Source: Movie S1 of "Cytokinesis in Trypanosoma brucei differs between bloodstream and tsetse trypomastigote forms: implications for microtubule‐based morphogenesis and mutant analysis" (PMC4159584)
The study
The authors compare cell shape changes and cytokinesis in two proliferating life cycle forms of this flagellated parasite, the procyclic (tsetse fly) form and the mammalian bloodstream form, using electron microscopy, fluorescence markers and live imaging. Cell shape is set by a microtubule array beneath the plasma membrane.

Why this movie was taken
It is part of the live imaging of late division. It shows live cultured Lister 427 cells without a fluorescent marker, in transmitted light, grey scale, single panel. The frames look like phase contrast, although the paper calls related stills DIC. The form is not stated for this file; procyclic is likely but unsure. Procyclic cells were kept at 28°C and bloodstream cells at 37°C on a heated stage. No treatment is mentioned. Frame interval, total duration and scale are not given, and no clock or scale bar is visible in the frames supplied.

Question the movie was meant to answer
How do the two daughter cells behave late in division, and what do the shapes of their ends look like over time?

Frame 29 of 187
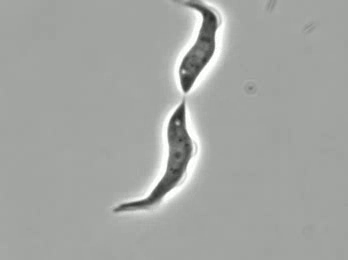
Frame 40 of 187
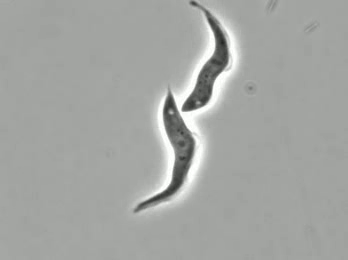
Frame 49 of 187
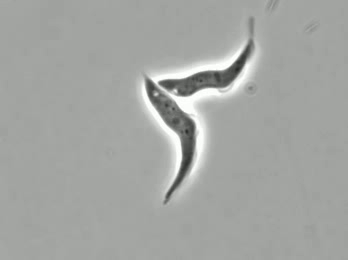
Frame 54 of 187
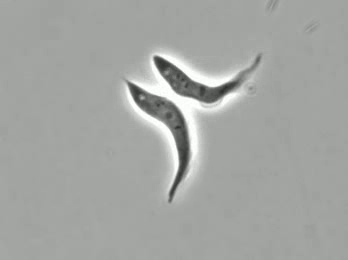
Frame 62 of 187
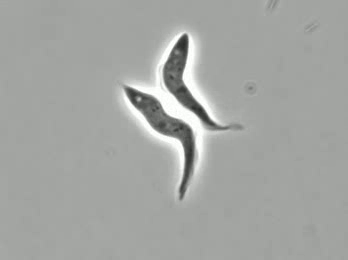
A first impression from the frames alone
The link separates asymmetrically, leaving its remnant on the pointed daughter only. Seen: after release a faint hair continues beyond the lower cell's tip (frames 38-62), while the upper posterior is a clean wedge or cone with no hair. Inference: scission, or the weakest point, lies at or next to the blunt daughter's tip, so one daughter inherits the bridge material. This would fit a bridge built as an extension of the newly formed posterior end. The background does not say where along the link the cut falls.

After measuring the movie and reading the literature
Only the pointed daughter keeps a visible tail
In the one trypanosome division that could be scored, a thin tail in place of the link stays on the sharp-ended daughter while the blunt-ended one comes away without a visible tail, an asymmetry the authors already describe as pointed versus rounded ends and draw in their summary figure.

First, the limits. This is one division (1 of 1 that could be scored), and nothing in the files shows where the membrane is cut. The two other movies cannot be scored: in S3 one daughter is out of focus at separation, and S2 shows no release in the sampled frames.

The first reader's observation holds. In frames 1-29 the two trypanosomes look joined by a thin link that resembles the tapering end of the lower, pointed cell. From frame 35 the tips are offset and a hair continues beyond the pointed cell. It runs about 6 px past that tip in 89 usable frames, while the blunt cell shows only halo from 3 px on in 71 frames. It is still about 5 px long in the last frames.

I checked whether halo could hide an equal hair. Painted onto the blunt tip, the pointed cell's hair is detected in every frame at 5 px and full contrast. A 3 px stub, or a hair of half contrast, is usually missed. So an equal remnant is excluded, but a small or faint one is not. The blunt tip is also too close to its neighbour to measure cleanly until frame 52, so fast retraction of a short half remains possible.

The best explanation is that the hair is the drawn-out new posterior of the old-flagellum daughter, which makes up most of the visible bridge. The bridge profile nearly equals the two free tips placed at the same distance, so little visible material is lost. That result also counts against a stronger claim: the bridge is faintest near the blunt cell in 28 of 28 frames, but two free tips would look the same, so this does not locate the cut. Cell identity is inferred from body size, free flagellum and anterior shape, which match published daughters.

The paper largely has this. It says one rounded and one pointed end are evident in this movie before and after abscission, links the difference to resolution of the bridge and to midbody inheritance by one daughter, shows microtubules continuing from the new posterior, and draws a thin spike on the old-flagellum daughter only. The remaining figures add no view of the ends after release. A later paper repeats the rounded and pointed ends.

What remains is a measured, persistent tail in one pair and a plausible but untested cut position. Interest is low.

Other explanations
1. A short or faint remnant also stays on the blunt tip (about 15%). For: spike-in shows stubs up to 3-4 px and half-contrast hairs are usually missed. Against: median contrast is 0 at 4-6 px. 2. Cut mid-bridge, with the blunt cell's half retracting fast (about 12%). For: the upper tip first passes the clear-of-neighbour test at frame 52, so frames 35-51 cannot be measured cleanly, and the gap shrinks in frames 30-34. Against: no stub seen by eye in frames 35-41. 3. Membrane already cut before frame 35, or before the movie, with the tips only adhering (not exclusive). For: two free tips nearly mimic the bridge. Against: the cells stay tip to tip through vigorous movement in frames 1-29. 4. Optical or compression artefact, flagellum or debris (<3%). Against: the hair turns with the cell, sits at the granule-bearing posterior, and is absent on the equally processed other cell.

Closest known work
Nearest: PMC4159584 (source, opened): same movie, same asymmetry, spike drawn in Fig 7G. Left as new: only the measured hair, its persistence to the last frame, and a suggested cut position, from one division. PMC6771564 (opened, passages): confirms rounder new-flagellum and pointed old-flagellum daughters and likens such features to yeast bud and birth scars; passages read do not mention a bridge remnant. PMC3988969 (opened, passages): an EB1 line joins the two posterior tips during division; does not follow the cut. PMC7994562 and PMC6174351 (search abstracts only): asymmetric midbody inheritance in animal cells, an analogy.

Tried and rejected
Movie S3 as a second separation: second daughter out of focus, and images held for about 25 frames each. Slow resorption from falling contrast: confounded by pose and focus. Gap shrinkage in frames 30-34 as bridge shortening: not separable from tips sliding or overlapping. The bridge's contrast minimum as proof of a weak point: dropped, since two free tips give the same minimum. The few minima at 0.3-0.4 in a check were swapped labels: sorted by position, 28 of 28 lie nearer the blunt cell. An equal hair hidden by halo: rejected by the spike-in for 5 px or more at full contrast only.

